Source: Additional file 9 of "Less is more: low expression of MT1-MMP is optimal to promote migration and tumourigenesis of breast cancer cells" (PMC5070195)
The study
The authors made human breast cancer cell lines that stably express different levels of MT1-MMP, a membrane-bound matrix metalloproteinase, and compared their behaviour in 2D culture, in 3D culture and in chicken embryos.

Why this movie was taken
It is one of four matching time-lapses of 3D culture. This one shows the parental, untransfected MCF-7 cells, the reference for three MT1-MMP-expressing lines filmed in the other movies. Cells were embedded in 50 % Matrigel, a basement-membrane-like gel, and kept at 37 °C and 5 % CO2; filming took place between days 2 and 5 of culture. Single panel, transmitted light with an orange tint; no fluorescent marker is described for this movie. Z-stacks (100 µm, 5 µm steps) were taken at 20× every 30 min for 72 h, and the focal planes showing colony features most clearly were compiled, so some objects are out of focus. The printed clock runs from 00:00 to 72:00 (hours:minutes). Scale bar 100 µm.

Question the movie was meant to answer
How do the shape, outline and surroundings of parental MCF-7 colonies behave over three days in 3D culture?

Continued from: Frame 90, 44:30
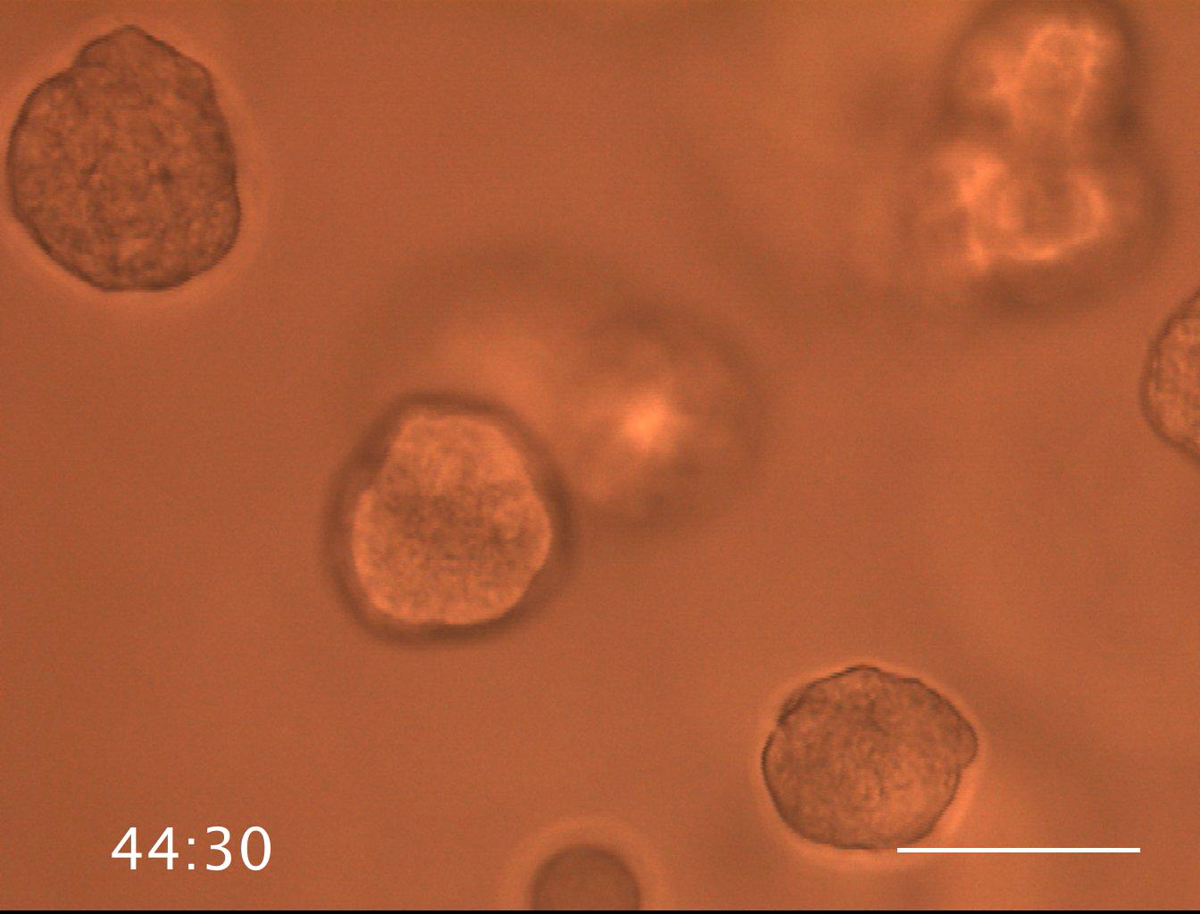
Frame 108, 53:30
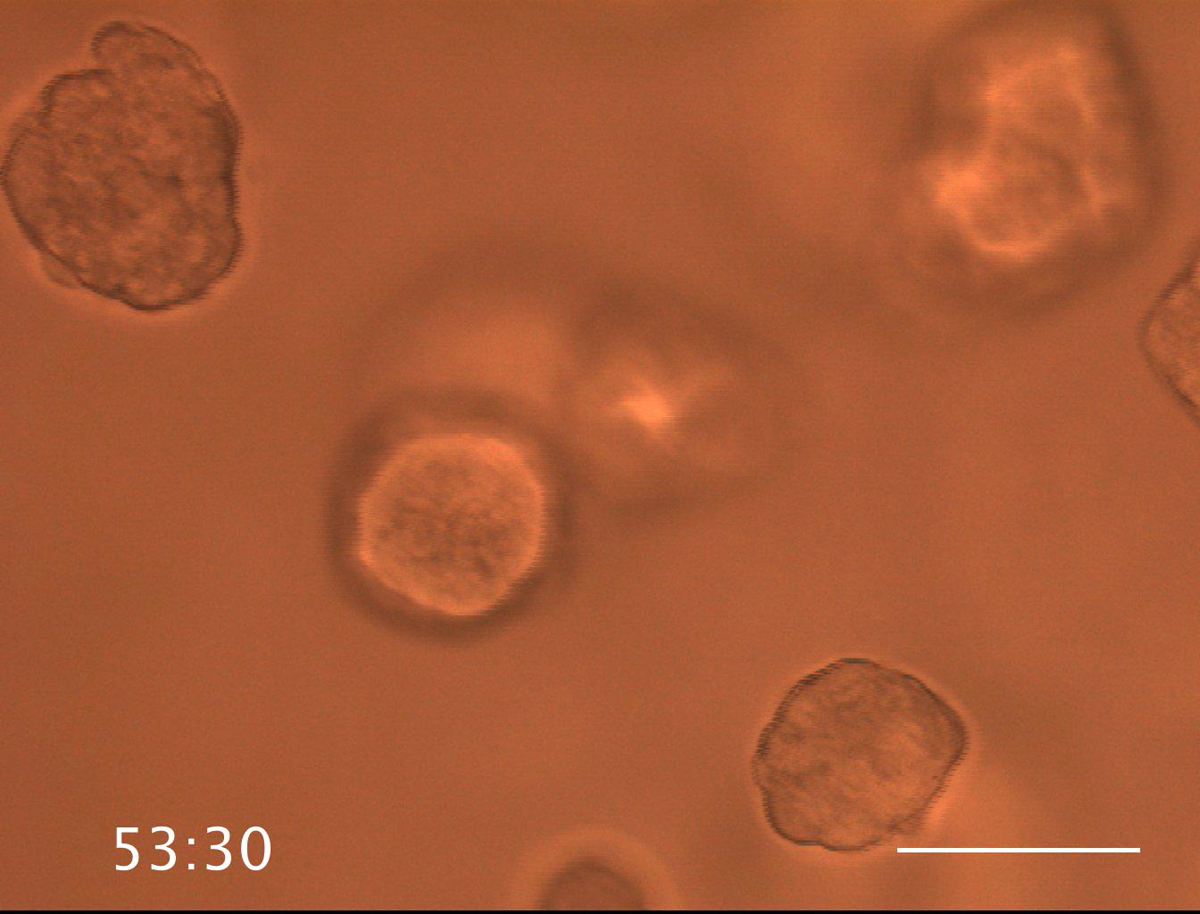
Two neighbouring colonies are probably coalescing. The waist between the topmost and the previously merged colony straightens along its outer side by 47:30, and by 53:30 one continuous shadow encloses both, with only a shallow inner indentation. Spreading E-cadherin contacts and cortical tension would explain this slow rounding, although blur still leaves overlap at different depths possible.

The far-left colony instead becomes less round. Its persistent cone widens into a rounded lobe, a notch cuts in beside it by 52:00, and the opposite flank is indented by 53:30; the colony lengthens from about 110 to 120 µm. Cell crowding or uneven contractility could push out this multicellular bulge, which stays broadly attached rather than invading.

The lower colony's shoulder lasts until about 47:30, then gives way to an angular corner. The central colony loses its narrow upper end by 47:30; its later apparent shrinkage is doubtful, because its surrounding shadow keeps its size. No cell visibly enters the gel.

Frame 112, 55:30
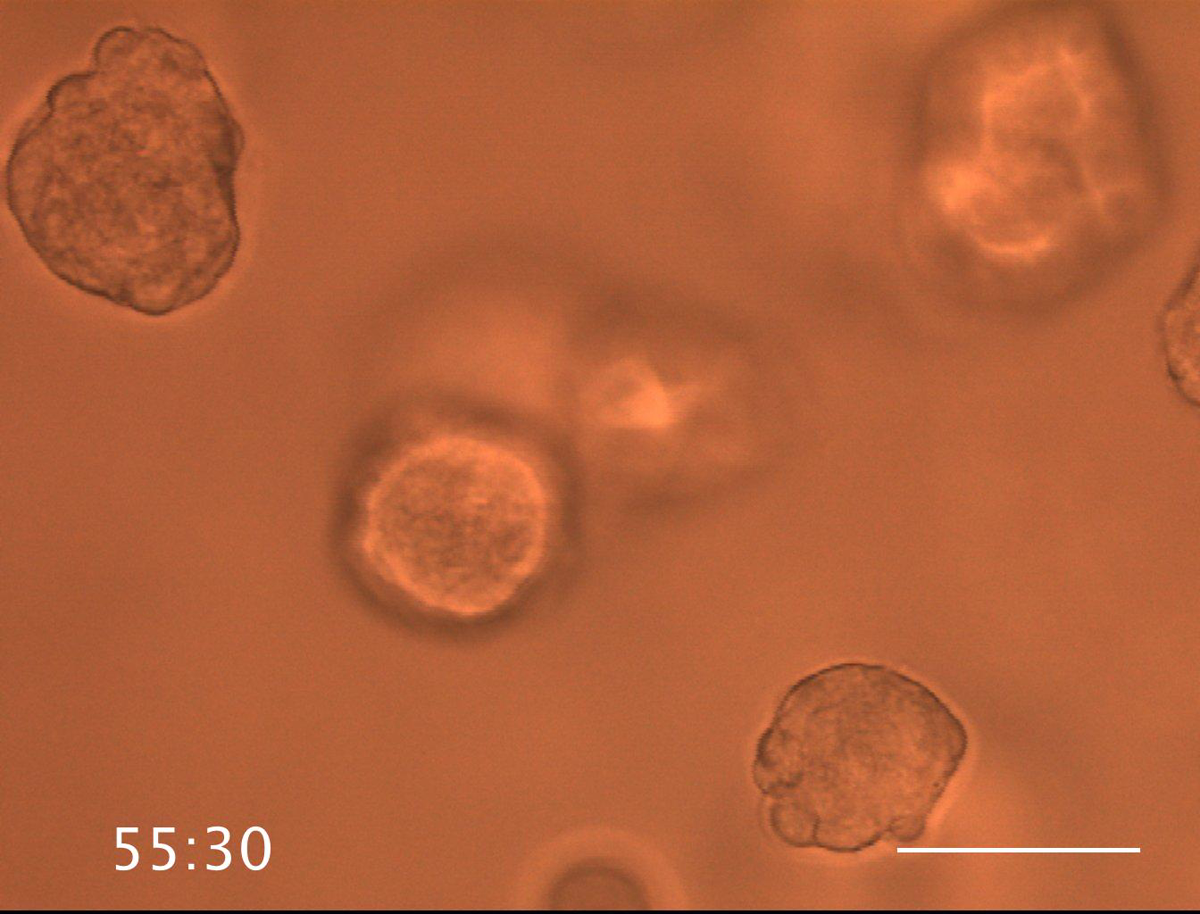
Cells at the rim of the lower colony are loosening or rounding up while staying attached. The colony's angular but fairly smooth outline starts to bulge on the side facing the central colony by 54:30. A rounded lobe is clear by 55:00, and by 55:30 two lobes there and a third on the underside are marked off by creases. At about 15–20 µm they are roughly cell-sized, which fits cells bulging as cortical tension or junctional packing changes locally. Mitotic rounding is possible, though several lobes within an hour could also mean blebbing from a stressed cell; no chromosomes or fragments are visible to decide.

The far-left colony's multicellular lobe persists, but its rim is now scalloped and a rounded, cell-sized bulge narrows the notch beside it, so rim cells are rearranging there too. The central colony stays compact, and the probably coalesced colony keeps one outline. The right-edge colony shifts about 9 µm out of view. Sizes barely change, and no cell visibly invades the gel.

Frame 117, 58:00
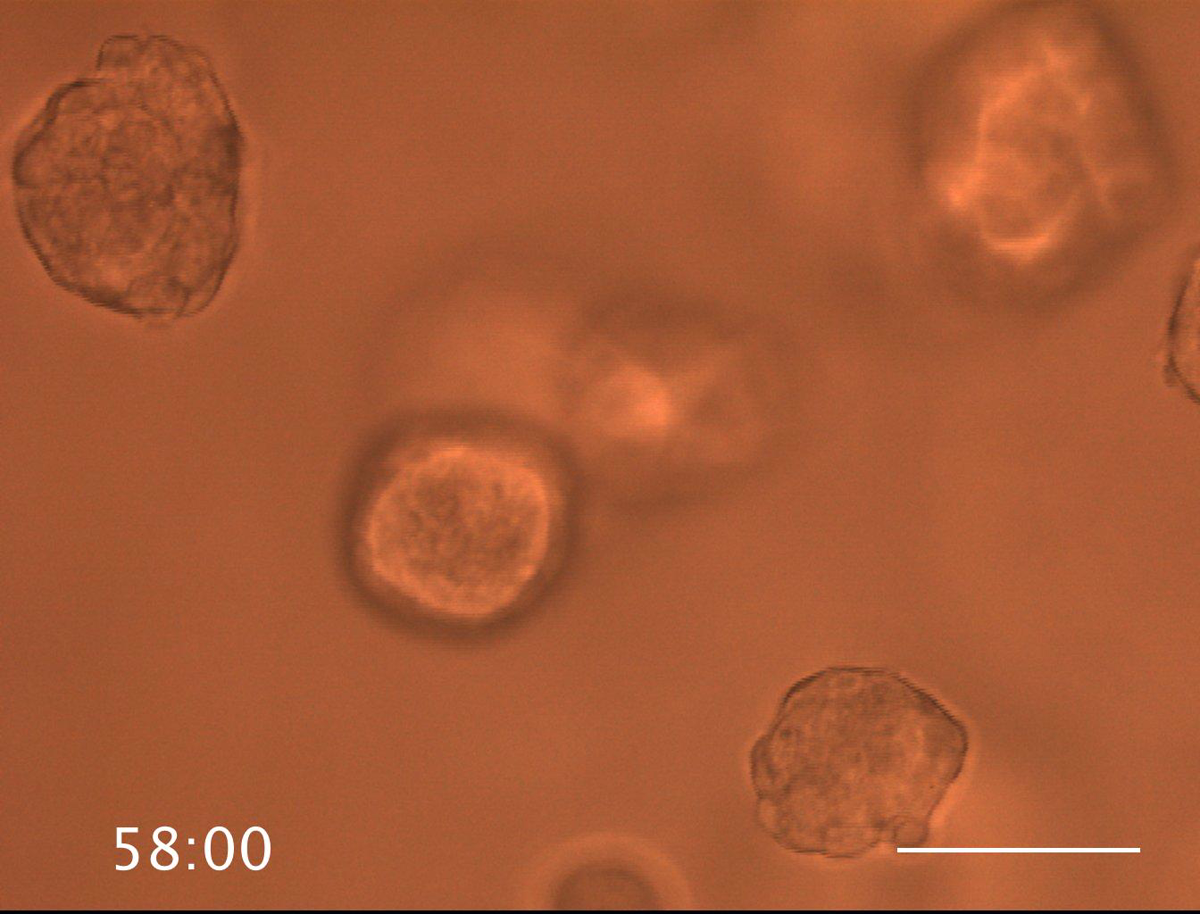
The lower colony is taking most of its bulging rim cells back in, so the loosening at 55:30 was largely reversible. A pale, rounded swelling projects from its lower rim at 56:00 but is gone by 56:30, and the lobes facing the central colony flatten into a gently uneven edge. Re-tightened junctions and cortical tension would explain this. It weakens the idea of progressive blebbing death, although the pale swelling itself may have been a brief bleb, and division remains unresolved. One small, rounded body persists on the underside, so recompaction is incomplete.

The far-left colony keeps its multicellular lobe. The cell-sized bulge in its notch blends into the colony's shoulder, leaving a sharper step, while the indented opposite flank straightens by about 57:00. Creases then mark off cells at its lower rim by 58:00, which suggests local rearrangement, though a focus change could expose existing borders.

The central and probably coalesced colonies change little. Sizes hold, and no cell visibly invades the gel.

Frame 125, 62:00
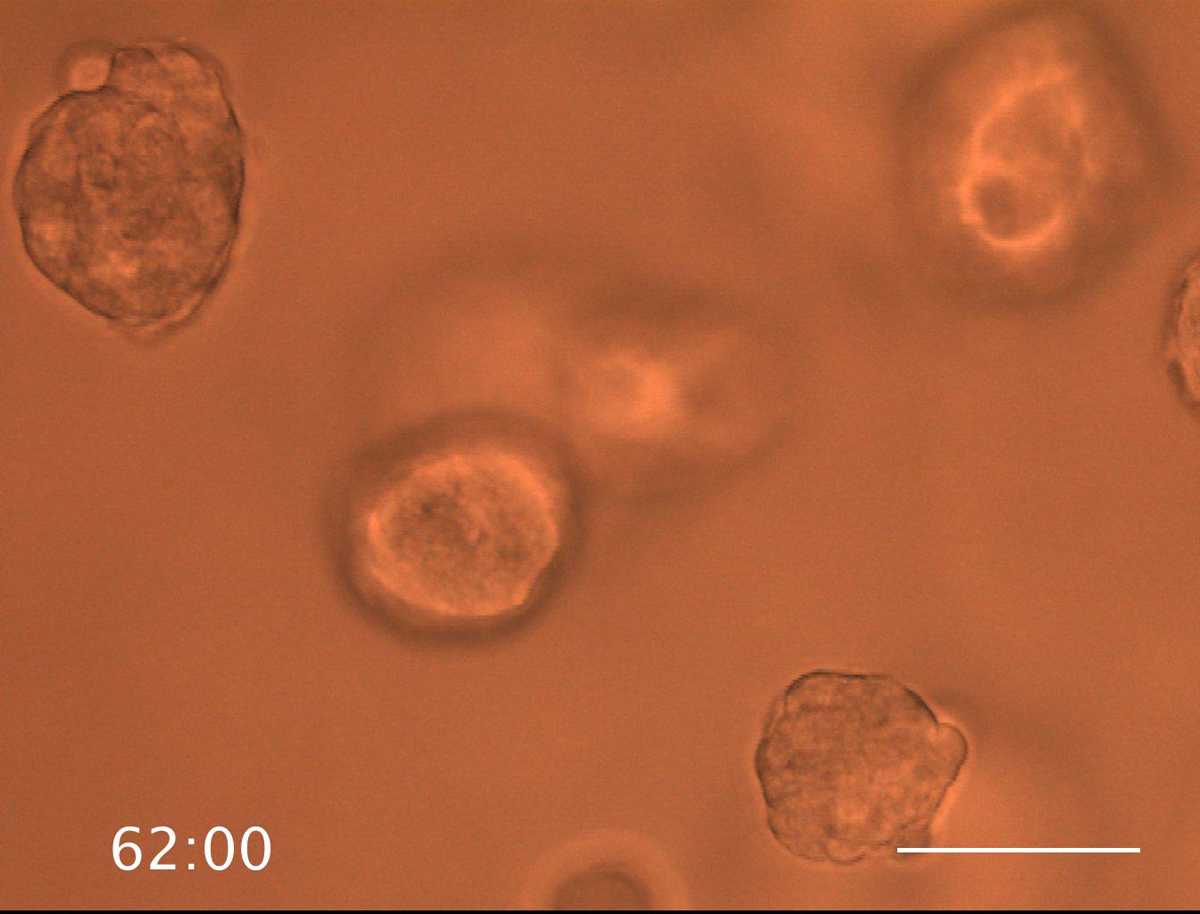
Single cells at the rims of two colonies are bulging outward while the groups hold together. In the far-left colony, a pale, rounded body about 15–20 µm wide emerges from 61:00 in the notch beside the multicellular lobe, and it is more distinct at 62:00. Its size and smooth outline fit a cell rounding up for division or being squeezed out by crowding, though a large bleb or a dying cell is possible; it still touches the colony, so it is not invasion. At the same colony's lower pole a clear cap about 22 µm wide and 12 µm high swells at 58:30–59:00 and has shrunk to a thin fringe by 60:30; its clarity and short life fit a bleb better than a cell.

The lower colony's corner starts to round into a lobe by 59:30 and is set off by a crease at 62:00. Lasting over two hours, it fits a displaced cell better than a brief bleb. Its underside stays uneven.

A round, darker area about 20 µm wide becomes clear inside the probably coalesced colony from 60:00, perhaps a cell or small cavity, but blur prevents calling it a lumen. Sizes hold, and no cell visibly enters the gel.

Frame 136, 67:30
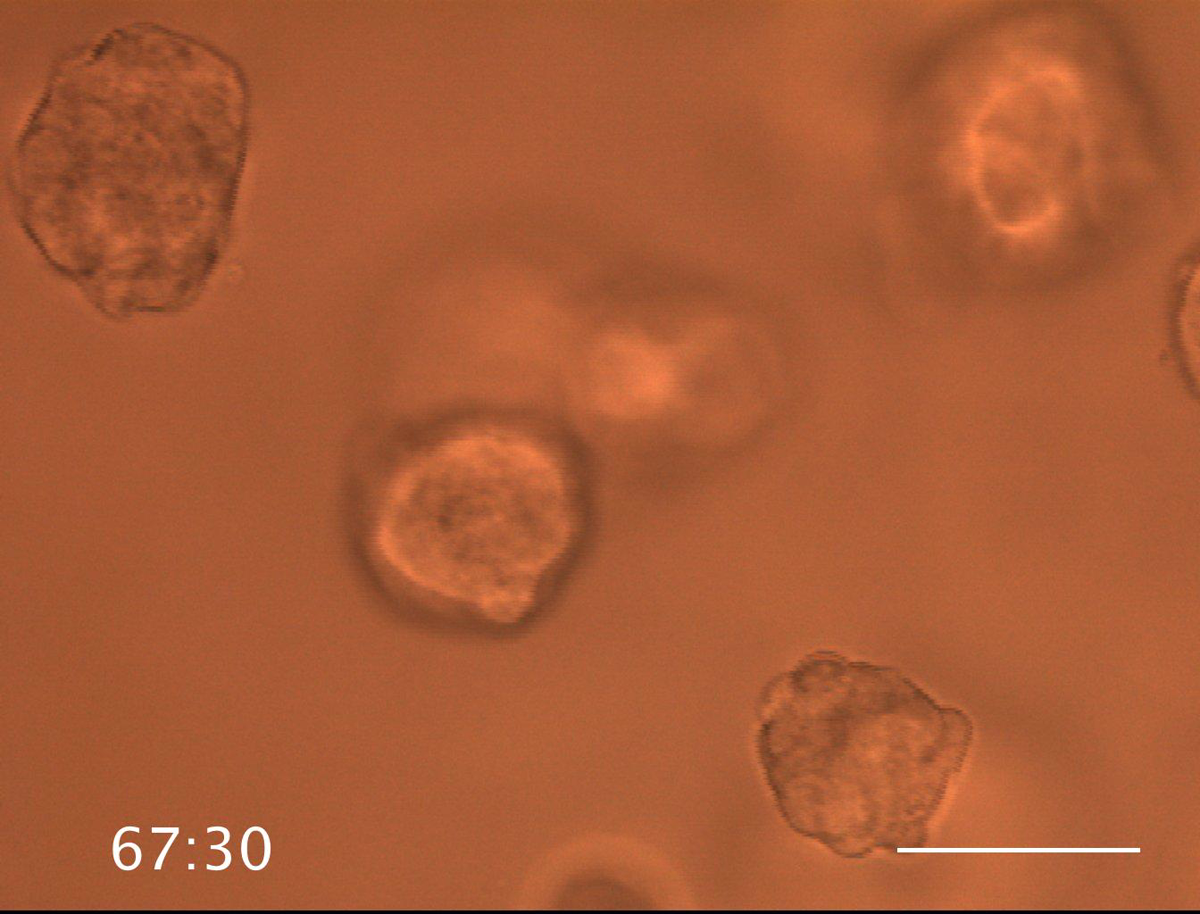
The colonies are still trading bulging rim cells for a closed outline, and the far-left colony repairs its notch almost completely. The pale, rounded body there stays distinct until 65:30, then disappears by 66:30; the step closes with it, and the multicellular lobe, present since about 53:30, blends into one angular contour by 67:30. Re-engaged E-cadherin contacts and cortical tension probably drew the cell back in, although loss out of focus is possible. Having lasted at least four hours, the body fits a displaced cell better than normal mitotic rounding, which usually takes about an hour.

New bulges form elsewhere. The lower colony keeps its corner cell, though its crease softens, and raises lobes on its opposite upper rim from about 65:00. The central colony, slightly indented from 64:00, pushes out a roughly 20 µm-wide lobe there by 67:30, cell-sized but possibly a bleb.

The coalesced colony's dark area fades, which gives no support for a stable lumen. Sizes hold, and no cell visibly invades the gel.

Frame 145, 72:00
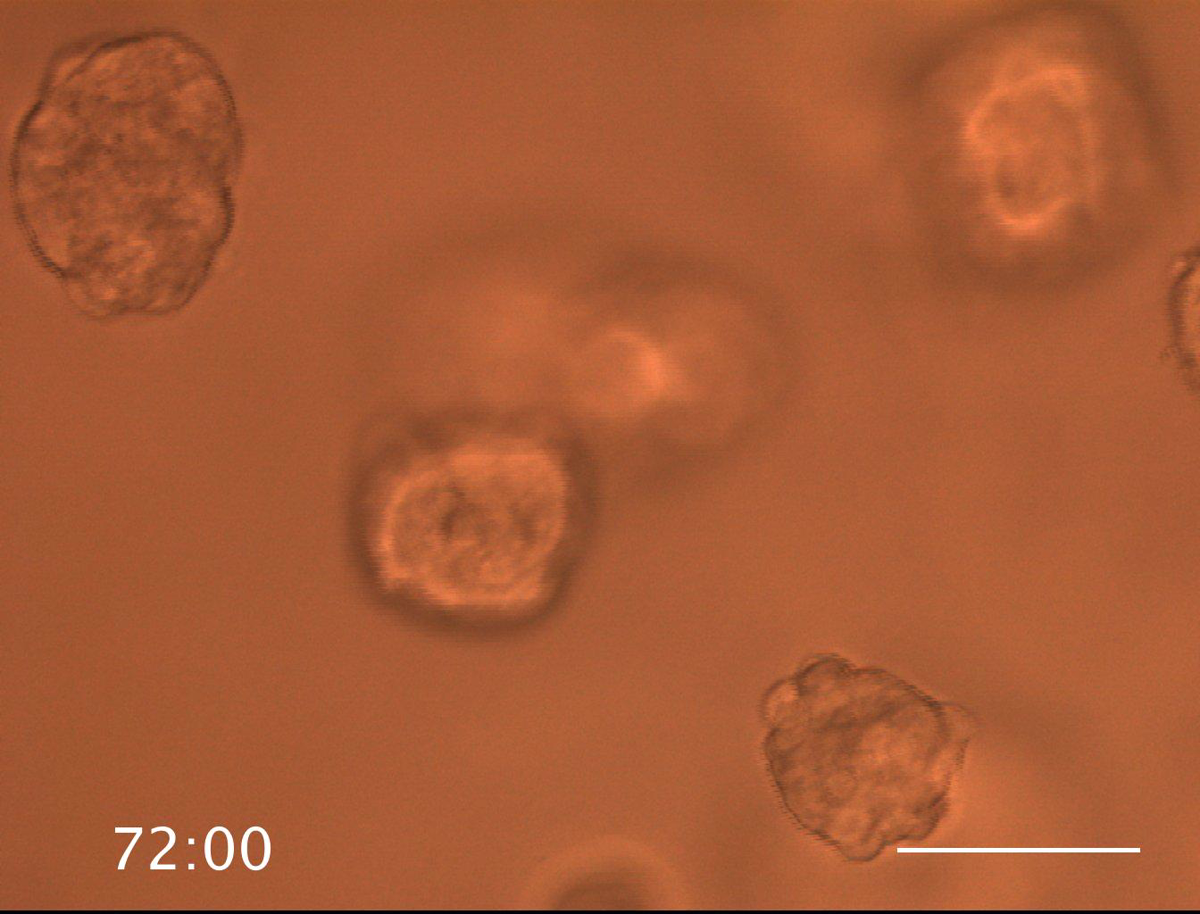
A rim cell in the central colony may divide here, and the group then takes its products back in. The roughly 20 µm lobe sharpens at 68:00–68:30, is replaced by two similar bodies about 14 µm wide at 69:00, and both have largely flattened into the rim by 70:00. One rounded body becoming two fits division better than earlier lobes did, although paired blebs remain possible without visible chromosomes. The colony then turns blocky.

The far-left colony relaxes into an oval by 70:00, then shows a new shallow notch at 72:00. The lower colony's corner cell fades to a thin fringe, while its opposite lobes become more distinct.

Over three days, the trackable colonies grew from about 60 to roughly 80–105 µm in mean diameter, mostly before about 36 h, and some probably coalesced. Their rims were reshaped repeatedly, yet no cell visibly invaded. That shows strong cohesion, but a closed outline alone does not report how little MT1-MMP the cells make, and transmitted light cannot show whether the matrix stayed uncleaved.

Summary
MCF-7 cells form cohesive colonies in which bulging rim cells are repeatedly drawn back, probably by E-cadherin junctions and cortical tension, while the group grows. At 00:00 the colonies are compact, mostly rounded and about 40–65 µm across. The far-left colony's mean diameter rises from about 63 µm to 92 µm at 24 h and 102 µm at 36 h, then stays near 105 µm; the lower colony goes from 59 to 79 µm by 30 h and then stops. If the colonies stay round, volume rises about 2.2-fold (lower) to 3.2-fold (far-left) in the first day. The first could be proliferation; the second outpaces one division per cell per day, so flattening or swelling probably adds to it.

Until about 31:30 most rim bulges vanish within an hour or two. From about 41:00 some last for hours: the far-left colony carries a multicellular lobe by 53:30 and largely absorbs it by 67:30, while the lower colony remains lobed at 72:00. Meanwhile colonies move in different directions. Two meet in projection at 19:00, overlap, draw apart at 24:30 and probably merge by about 31:30, then probably coalesce with the topmost one by 53:30, though blur leaves overlap possible.

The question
Partly answered. Parental MCF-7 colonies stay cohesive and multicellular for three days. Their outline goes from mostly smooth and rounded (00:00, 19:00, 31:30) to notched and lobed (53:30, 72:00), without sustained invasive strands. Fine threads, clear bleb-like caps and small rim bodies come and go, but no cell visibly leaves a colony whose edge is clear.

The surroundings are answered less well: the gel shows no visible tracks or cavities, yet transmitted light cannot reveal fine matrix cleavage, and blurred colonies could hide small protrusions. Nor is the closed outline specific to low MT1-MMP: in the three MT1-MMP-expressing companion movies, viewed at intervals, colonies also stay mostly rounded and closed. The clearer contrast is that large colonies there reach 150–200 µm, partly by joining, and one line surrounds itself with small round bodies, which are not seen scattered in the gel here. With one field per line, that contrast is only a lead.

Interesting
1. Growth slows (about 30–40 h) before the outlines roughen (after about 41 h). Crowding against the gel, weaker junctional tension, nutrient depletion or imaging stress could contribute. I am fairly confident of the sequence in the far-left and lower colonies, but not of its cause. Volumetric imaging with EdU, a death marker and E-cadherin staining, plus unfilmed controls, would help. The death marker should be cleaved PARP or annexin V, because MCF-7 cells are caspase-3 deficient [PMC4096536].

2. Colonies travel tens of micrometres, some toward each other, and probably coalesce without visible invading cells. They may pull through the gel, or the gel itself may deform. Movement is clear, but its mechanism is not, and fusion is only probable. Beads in the gel, two-colour colonies, confocal stacks and myosin inhibition would separate these.

3. Rim bulges seem to be of different kinds. Clear caps and bodies of 6–10 µm that come and go within an hour or two look like blebs; the far-left colony's pale body lasts at least four hours (61:30–65:30), suggesting displacement and reintegration; and the central colony's lobe becomes two bodies between 68:30 and 69:00, suggesting division. My confidence is low to moderate. H2B and membrane reporters, a death dye and imaging every few minutes would test this.

